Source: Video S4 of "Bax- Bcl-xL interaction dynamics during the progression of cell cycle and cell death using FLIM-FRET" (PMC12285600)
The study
The authors make U251-MG human glioblastoma cells that stably express the pro-apoptotic protein Bax fused to ECFP (FRET donor) and the anti-apoptotic protein Bcl-xL fused to YFP (acceptor), and follow their interaction in live cells by fluorescence lifetime imaging (FLIM-FRET).

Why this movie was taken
To follow ECFP-Bax lifetime in cells under drug stress. Three panels, left to right: control, gossypol (listed at 10 µM) and paclitaxel (listed at 1 µM, a microtubule stabiliser). Colour represents ECFP-Bax lifetime; a shorter donor lifetime means more FRET, read as closer Bax-Bcl-xL association. The related figure uses a 2-3 ns scale, but no colour key is visible in the frames shown, so which colour means short or long is unsure. Confocal FLIM, dry 40x objective. Printed clock runs from 0 to 48 hours; the interval and scale bar are not given.

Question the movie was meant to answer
Do the ECFP-Bax lifetime signal and the state of the cells change over time in each condition, and do the conditions differ?

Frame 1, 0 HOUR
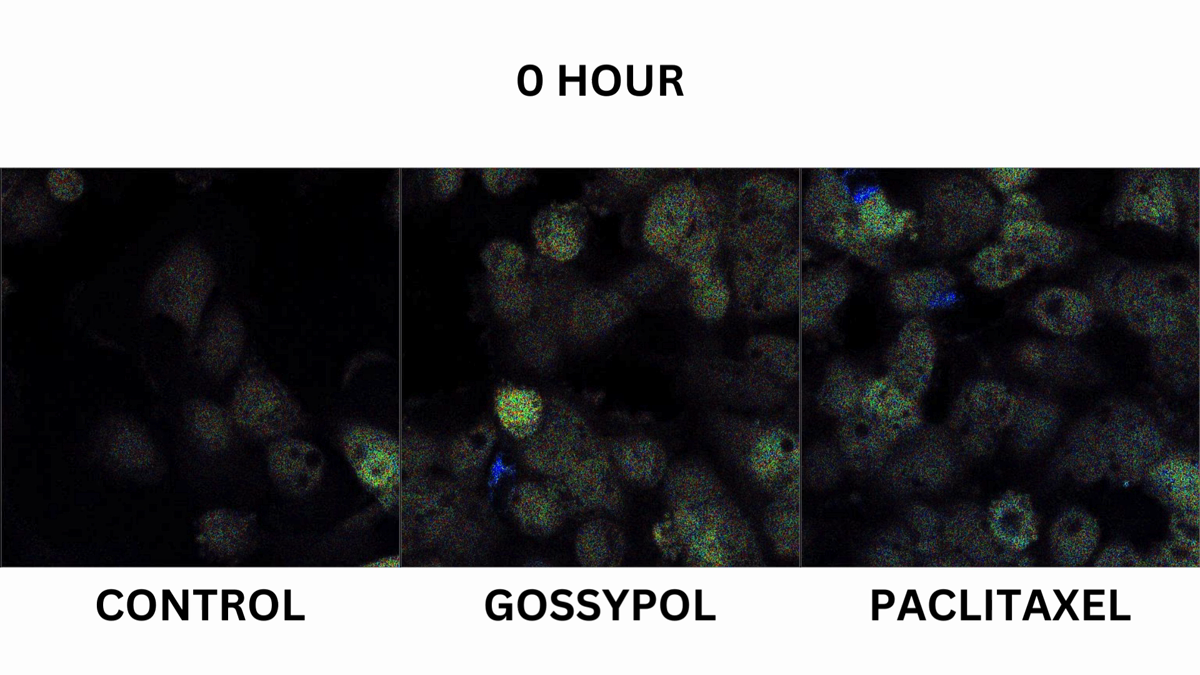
These U251 glioblastoma cells carry both sides of the switch that controls mitochondrial death. In healthy cells Bax is known to cycle between cytosol and mitochondria. Bcl-xL restrains it, either by returning it to the cytosol or, in some cells, by holding an inactive pool on mitochondria (PMC3594749). If restraint fails, Bax clusters on the mitochondrial outer membrane and permeabilises it, releasing cytochrome c. The two drugs test this restraint differently. Gossypol was introduced as a BH3 mimetic that should occupy the Bcl-xL groove, although in carcinoma cells its active isomer worked instead by inducing NOXA against MCL1 (PMC7464284). Paclitaxel freezes microtubules, and the resulting mitotic arrest can lead to Bcl-xL phosphorylation and inactivation.

At time zero most cells appear intact, with ECFP-Bax spread diffusely through the cell body and no obvious bright puncta of the kind clustered Bax would form. Expression differs greatly between cells. Lifetimes are mixed pixel by pixel within each cell, probably largely from low photon counts, so no bound or free state can be assigned. Dark round spaces in some cells are probably vacuoles or nuclear regions that exclude Bax. A few cells are already rounded, and one in the paclitaxel field has a scalloped edge, perhaps early blebbing. Small patches of uniform, distinct lifetime beside cells in both drug fields are possibly autofluorescent debris. The control field is sparser and dimmer, so each condition is best compared with its own start.

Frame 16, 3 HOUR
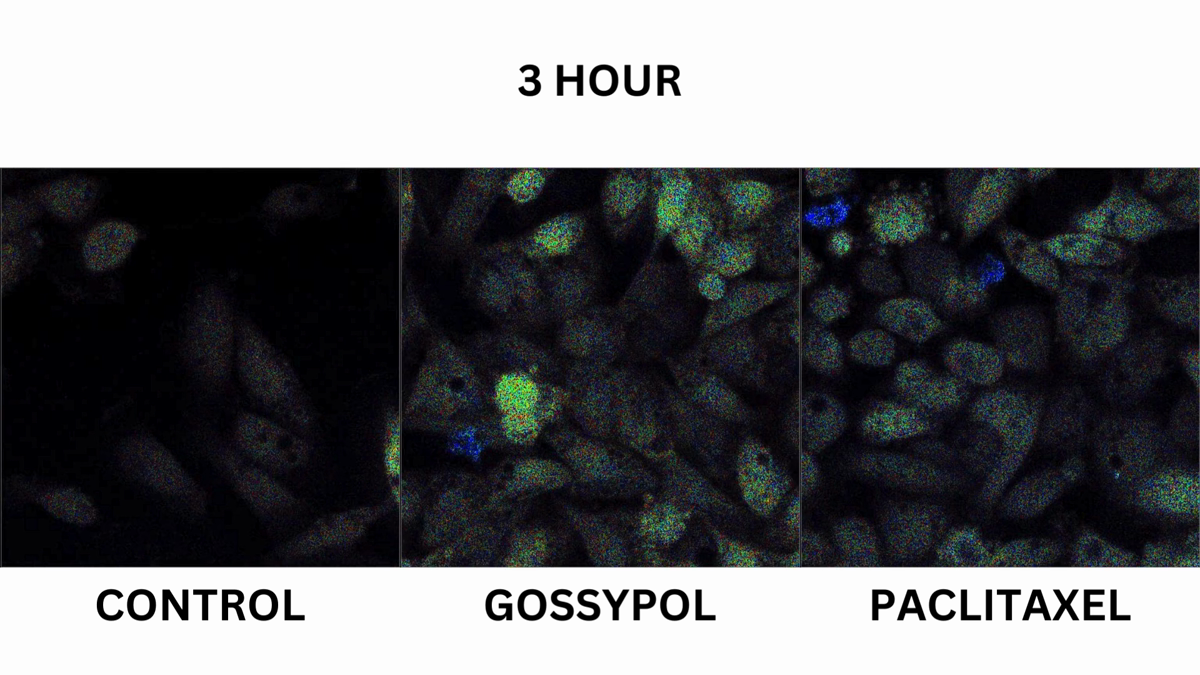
Most cells in all three fields are still alive and holding Bax in check at 3 hours: ECFP-Bax remains diffuse, without the bright puncta expected of mitochondrial clusters. Many control and gossypol cells have gone from rounded or blurred outlines to tapered, spindle-like shapes. Because untreated cells do this too, it probably reflects re-spreading and migration after handling, or a changed focal plane, rather than a drug effect. Paclitaxel cells are mixed, some elongated and many compact and oval, with no clear wave of mitotic rounding.

The clearest sign of possible damage is in the paclitaxel field, where one cell is now ringed by small round bodies, resembling apoptotic blebbing. It lies near a cell that already had a knobbly edge at the start, so the drug may not be the cause. In gossypol, the brightest cell remains intact, with a lumpy margin. Several gossypol cells are brighter and slightly shifted in lifetime, but the paclitaxel cells have shifted at least as far on average, so this early step cannot be credited to gossypol or read as Bax release.

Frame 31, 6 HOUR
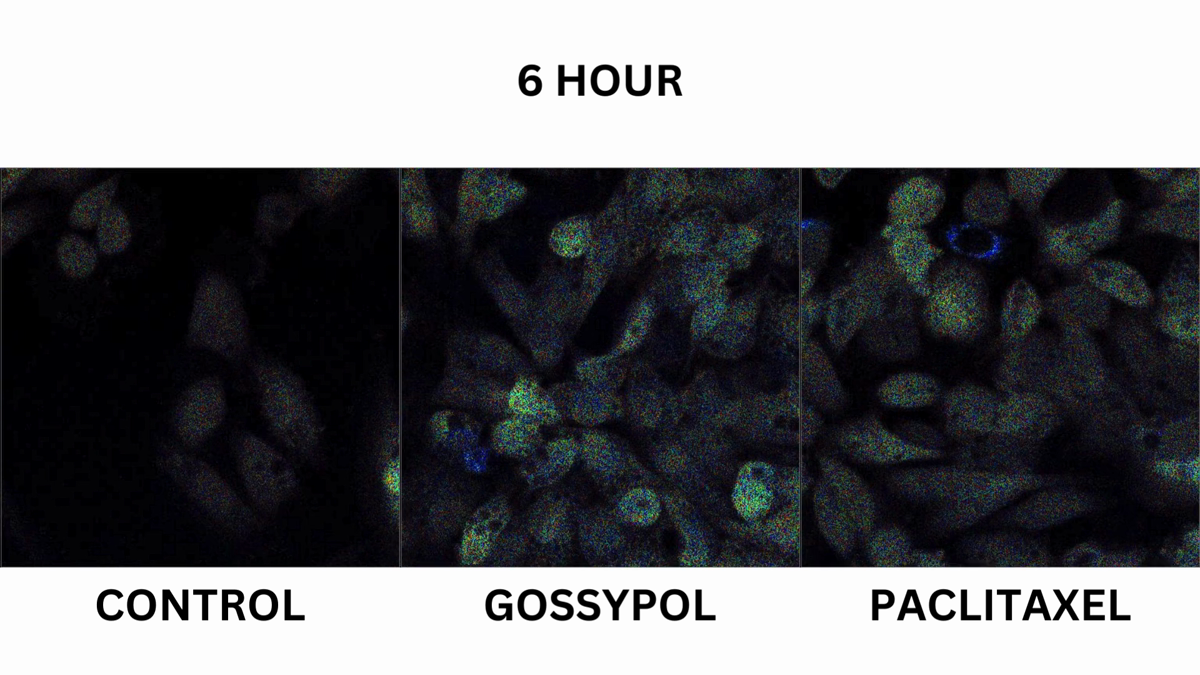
Most cells still restrain Bax at 6 hours: ECFP-Bax remains diffuse in all three fields, with no resolvable puncta. Cells have moved and changed shape too much between these samples for most to be followed individually.

Gossypol cells show the most suggestive stress. The formerly brightest cell is no longer one large, intense body; a smaller bright patch lies among compact cells there, so it may have shrunk, fragmented or left focus. Several gossypol cells are now rounded, one with signal ringing a dark centre and another beside a dark crescent, probably vacuoles or an excluded nucleus. This could be early injury or pre-division rounding. Their average lifetime has also edged away from its starting value, though by no more than the paclitaxel cells moved between 0 and 3 hours, so a change in Bax–Bcl-xL binding is not yet shown.

In paclitaxel, an irregular cell with a small body at its side lies where the cell ringed by small bodies was; if it is the same cell, it has survived its blebs so far. Many neighbours are elongated and attached, and a few are large and round, so mitotic arrest is not yet widespread. One uniform-lifetime patch there is now a granular ring around a dark, nucleus-like centre, so it is probably a cell with little ECFP-Bax rather than debris. Control cells remain intact; three small ovals now sit together at the upper left, perhaps through division or migration.

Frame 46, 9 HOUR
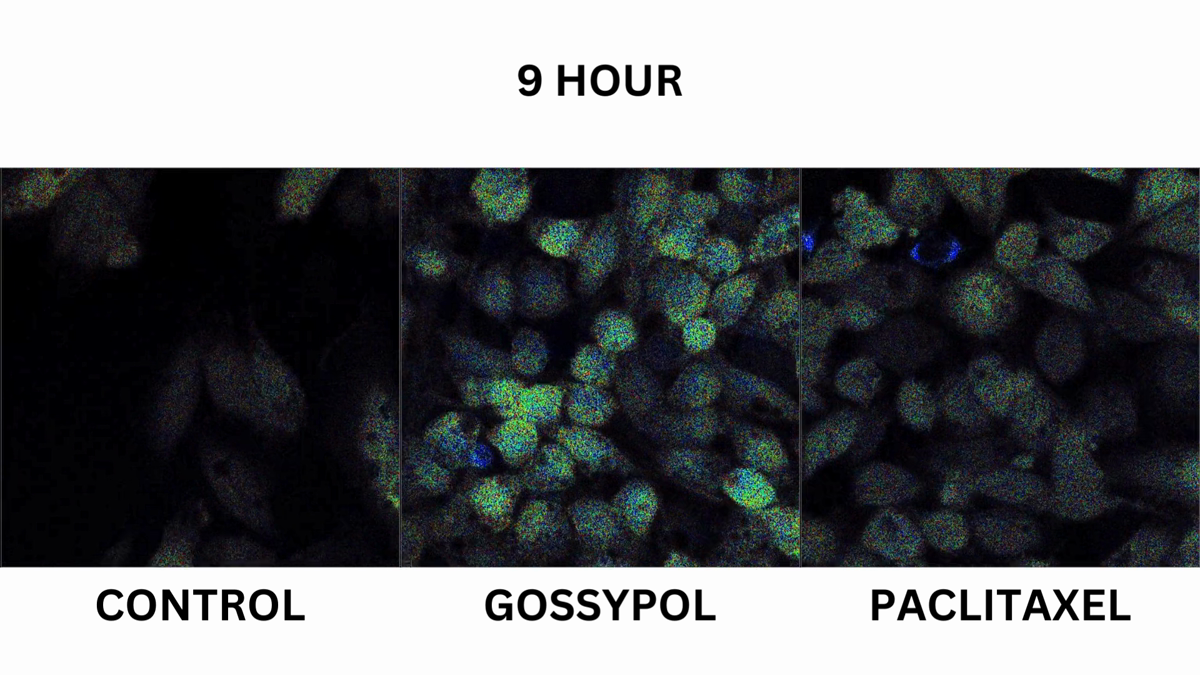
The gossypol-treated cells are losing their spread form together: within this 3-hour step many have become round or short and oval, where at 6 hours long processes and broad, overlapping cell bodies were common. That is too many for ordinary mitosis in an unsynchronised culture, so drug injury is the likelier cause, probably weakened adhesion and actomyosin contraction. Their ECFP-Bax signal is also brighter, as expected if the same protein is packed into thicker, contracted cells, although a higher focal plane could add to this. Bax still fills these cells without resolvable puncta, and few show clear blebs, so rounding seems to precede any visible Bax clustering. The brightest cells favour a narrower range of lifetimes, but higher photon counts could produce that without altered Bcl-xL binding.

Paclitaxel cells are changing more mildly: long spindles are fewer, and one cell has a lobed margin with a small body nearby, possibly blebbing. Control cells have moved but remain mostly broad or tapered, which argues against culture-wide rounding.

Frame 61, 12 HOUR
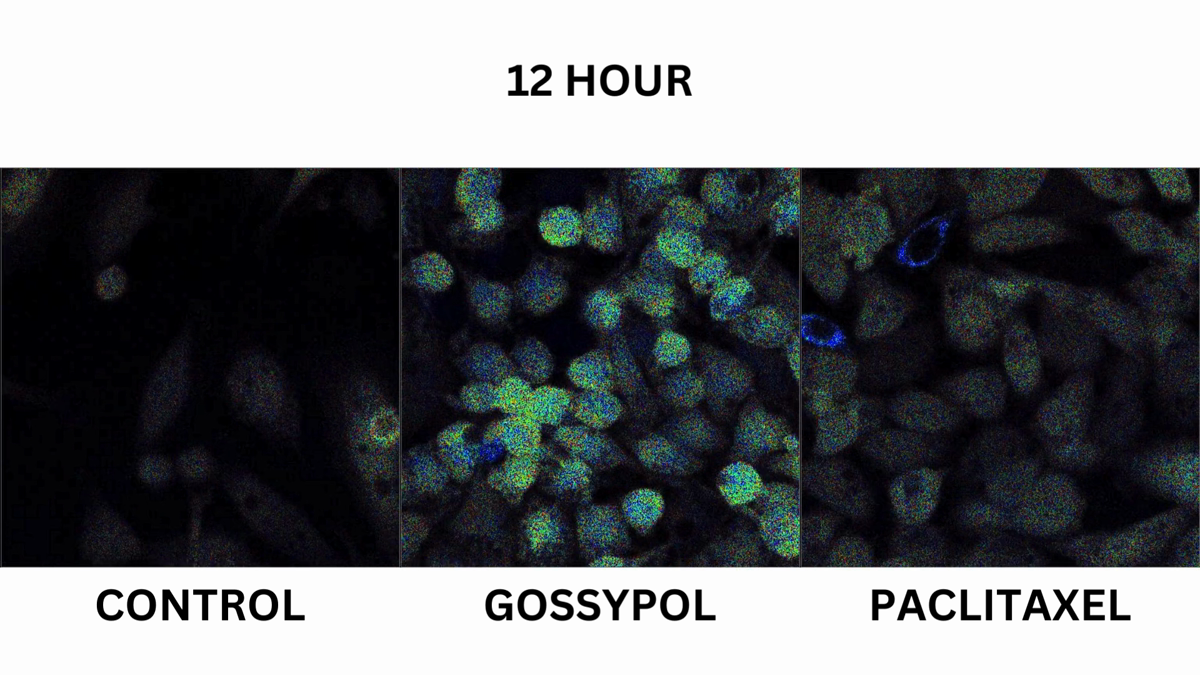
The gossypol cells continue to contract rather than recover, and their injury still falls short of visible execution. The bright oval cell near the lower right is now almost spherical, a chain of round cells lies in the upper right, and wider gaps separate some neighbours, consistent with failing adhesion. The tight bright cluster has persisted with little net movement. Their average ECFP-Bax lifetime, compared at equal brightness, has now moved clearly beyond the range of control and paclitaxel cells. That could mean altered Bax–Bcl-xL binding, but drug fluorescence or a changed environment around ECFP would also do it. These cells remain whole and ECFP-Bax stays diffuse, so the shift comes without resolvable clusters. Some dimmer cells remain spread, showing that the response is uneven.

Paclitaxel cells remain mostly broad, oval or elongated, which argues against widespread mitotic arrest or the progressive loss of spindles suggested at 9 hours. Two granular rings with the distinct lifetime now surround dark, nucleus-like centres. One has kept this form since 6 hours while moving and stretching, as a living cell with autofluorescent cytoplasm and little ECFP-Bax would; clustered ECFP-Bax is less likely.

In control, two similarly small round cells sit together, possibly new daughters, though division was not captured.

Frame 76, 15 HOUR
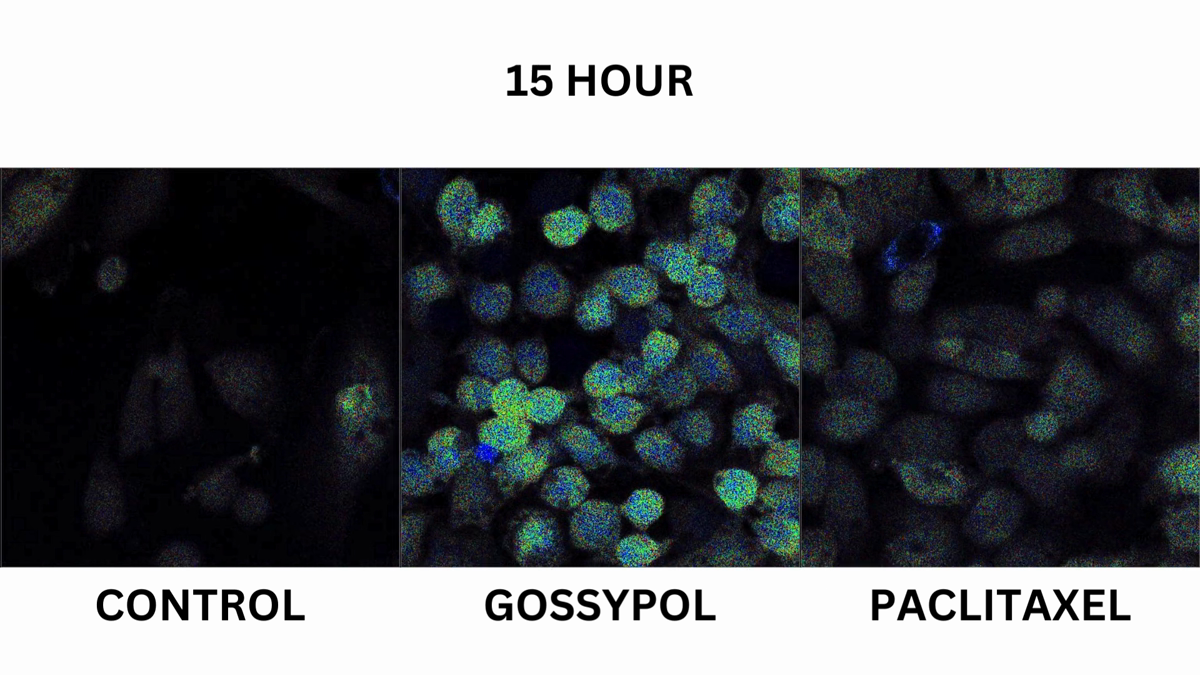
Most gossypol cells have now rounded. The dim, spread cells that held out at 12 hours are mostly short or spherical, and the tight bright cluster resolves into separate smooth balls, as expected if cells are losing grip on the substrate and each other. Faint fringes around some may be retraction fibres, and a few dim cells are still angular. Their average lifetime keeps moving in the same direction while their signal stays bright, so the shift is not simply loss of ECFP. The cells are still whole and their ECFP-Bax diffuse, without resolvable clusters. Beside the cluster, the uniform-lifetime body has become smaller and denser, either rounding like its neighbours or condensing as it dies.

Paclitaxel cells look more oval, but remain broad and attached, without a mitotic wave. One granular ring is gone from view, while the other is longer and a little dimmer but still encloses its dark centre, so it has changed shape rather than fallen apart. A lower cell has gained a brighter, patchy rim around a dark interior, perhaps stress or vacuolation rather than proven Bax clustering.

Control cells stay spread. Near the former round pair, one cell is now irregular with small bodies nearby, so a healthy daughter pair is less certain.

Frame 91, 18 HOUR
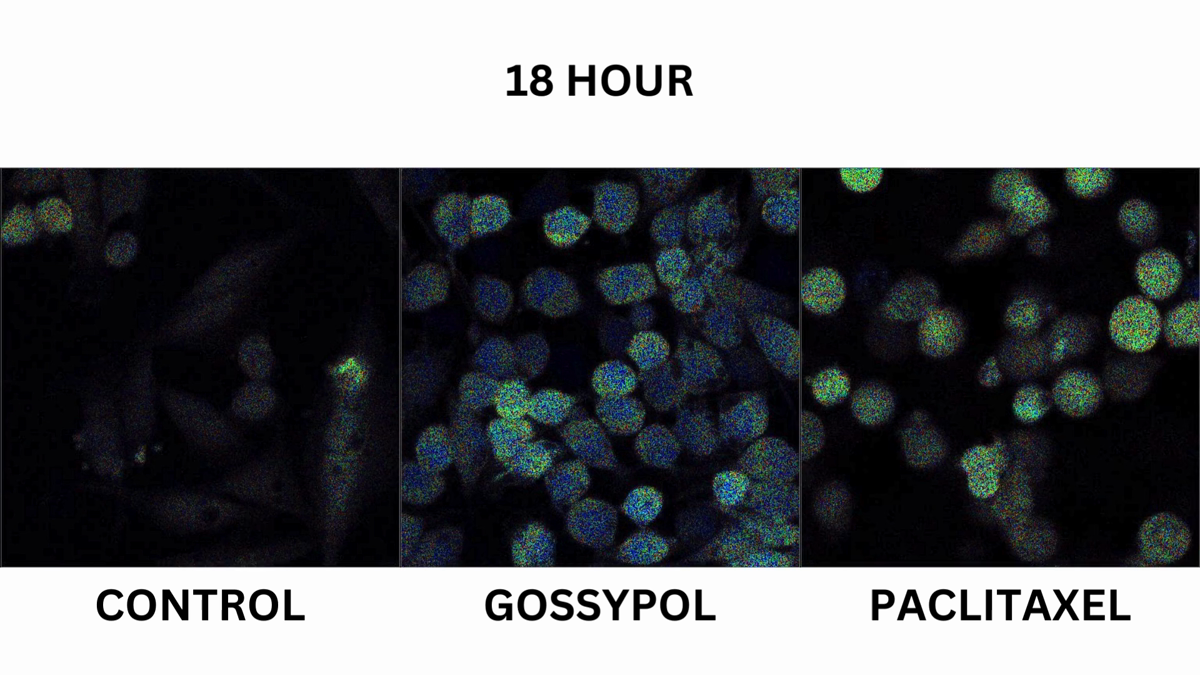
The paclitaxel view has changed as a whole. The crowded, broad cells of 15 hours give way to fewer, separated and often brighter spheres on an almost empty background. Unsynchronised cells should reach mitotic arrest one by one over a whole cell cycle, so a switch of the entire field within 3 hours is more simply explained by a higher focal plane, which would show rounded cells standing above the attached layer, or by a different field. A faint granular body near the former granular ring is blurred and dim, as that cell would look from above its focus. The spheres themselves are real: with microtubules stabilised, many may be held in mitosis, but chromosomes are unlabelled and detached or dying cells would also be round. One bright cell is lobed, perhaps blebbing; the smooth spheres still hold diffuse ECFP-Bax, at the lifetimes of the earlier spread cells.

The gossypol cells are dimmer, and some on the right are angular or elongated, so the rounding is uneven or partly reversible. Their lifetimes have moved further from those of the paclitaxel cells, possibly a drug-specific difference in Bax–Bcl-xL binding, though its direction is unknown.

In control, spread cells persist, and two matched round cells now lie where one broad cell was, probably after division.

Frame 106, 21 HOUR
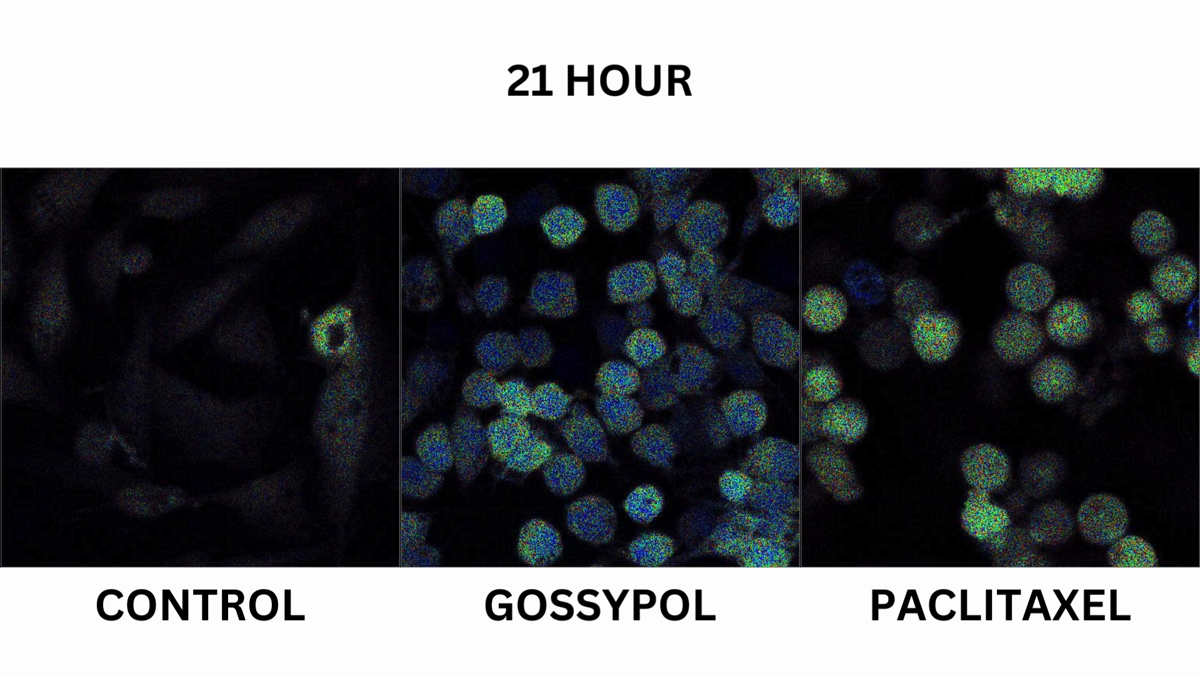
The rounded paclitaxel cells stay round for a second sample. Two spheres at the left lie near earlier ones; if they are the same cells, their rounding has lasted far longer than an unperturbed mitosis of about an hour, which would favour arrest, although dying or loosely attached cells would also stay round. This does not show that the whole population has rounded. A granular body of distinct lifetime is now in better focus as a filled disc, where the granular cell of 6–15 hours was a ring around a dark nucleus; if it is that cell, the plane is now passing higher through it, and attached neighbours would be below view. The lobed cell is no longer recognisable, and a beaded strand and faint ragged material nearby could be retraction fibres or cell remnants.

Most gossypol cells can be matched one to one, so they have nearly stopped migrating. Some angular cells have rounded again; their lifetimes continue to drift slowly in the same direction, still without resolvable Bax clusters.

In control, the round pair is gone and flat cells occupy that area, as re-spreading daughters would. The bright patch on the long cell is now a lumpy ring around a dark hole, probably a vacuolated or dying cell, showing that isolated damage occurs without drug.

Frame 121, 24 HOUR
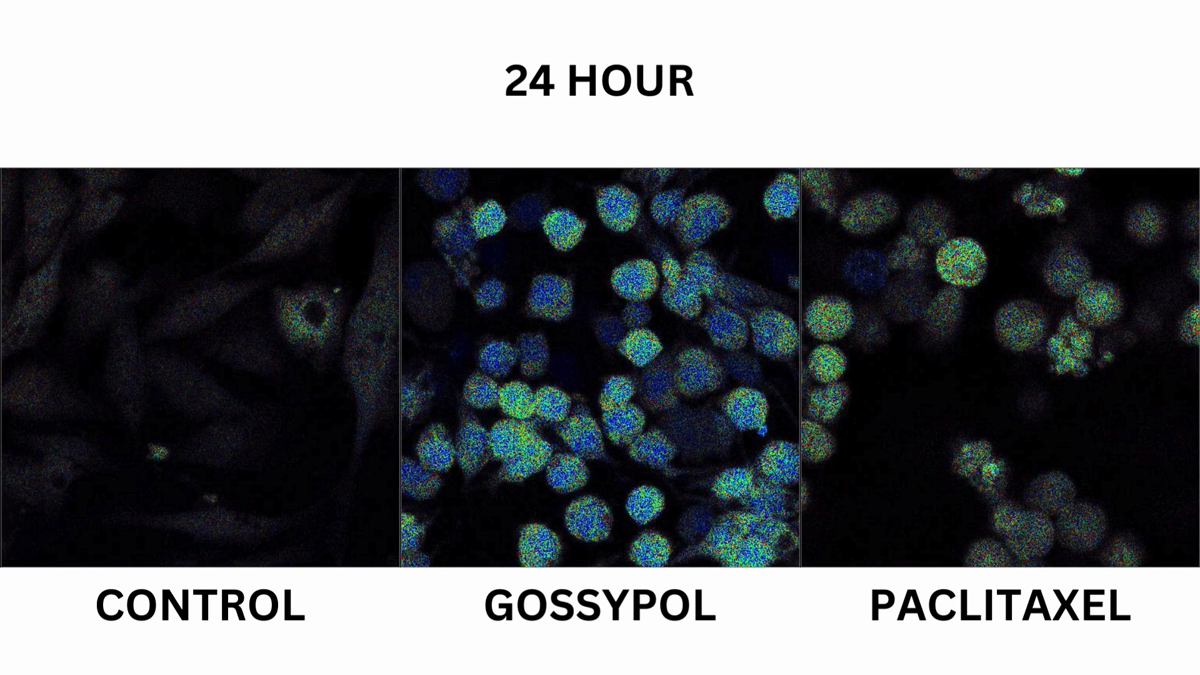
Some of the rounded paclitaxel cells are now breaking up. Three lumpy clusters of small round bodies have appeared among the spheres, one probably formed from the lower sphere of the right-hand group and one near the former lower pair. This is the clearest apoptotic-looking blebbing so far. In apoptosis generally, caspases activate ROCK1, and actomyosin contraction drives blebbing; prolonged mitotic arrest can lead there as Mcl-1 falls and Bcl-xL is phosphorylated. Neighbours remain smooth, so commitment differs from cell to cell. The fragments keep lifetimes much like those of intact spheres, so no distinct change in Bax–Bcl-xL binding accompanies this breakup.

Gossypol cells largely hold their places and shapes but are brighter. One at the right has a small protruding body, and an upper-left cell has faded beside small bodies, perhaps the first blebs.

Control cells remain spread. The cell around the dark hole is broader and dimmer, which weakens my dying-cell reading and favours a surviving vacuolated cell.

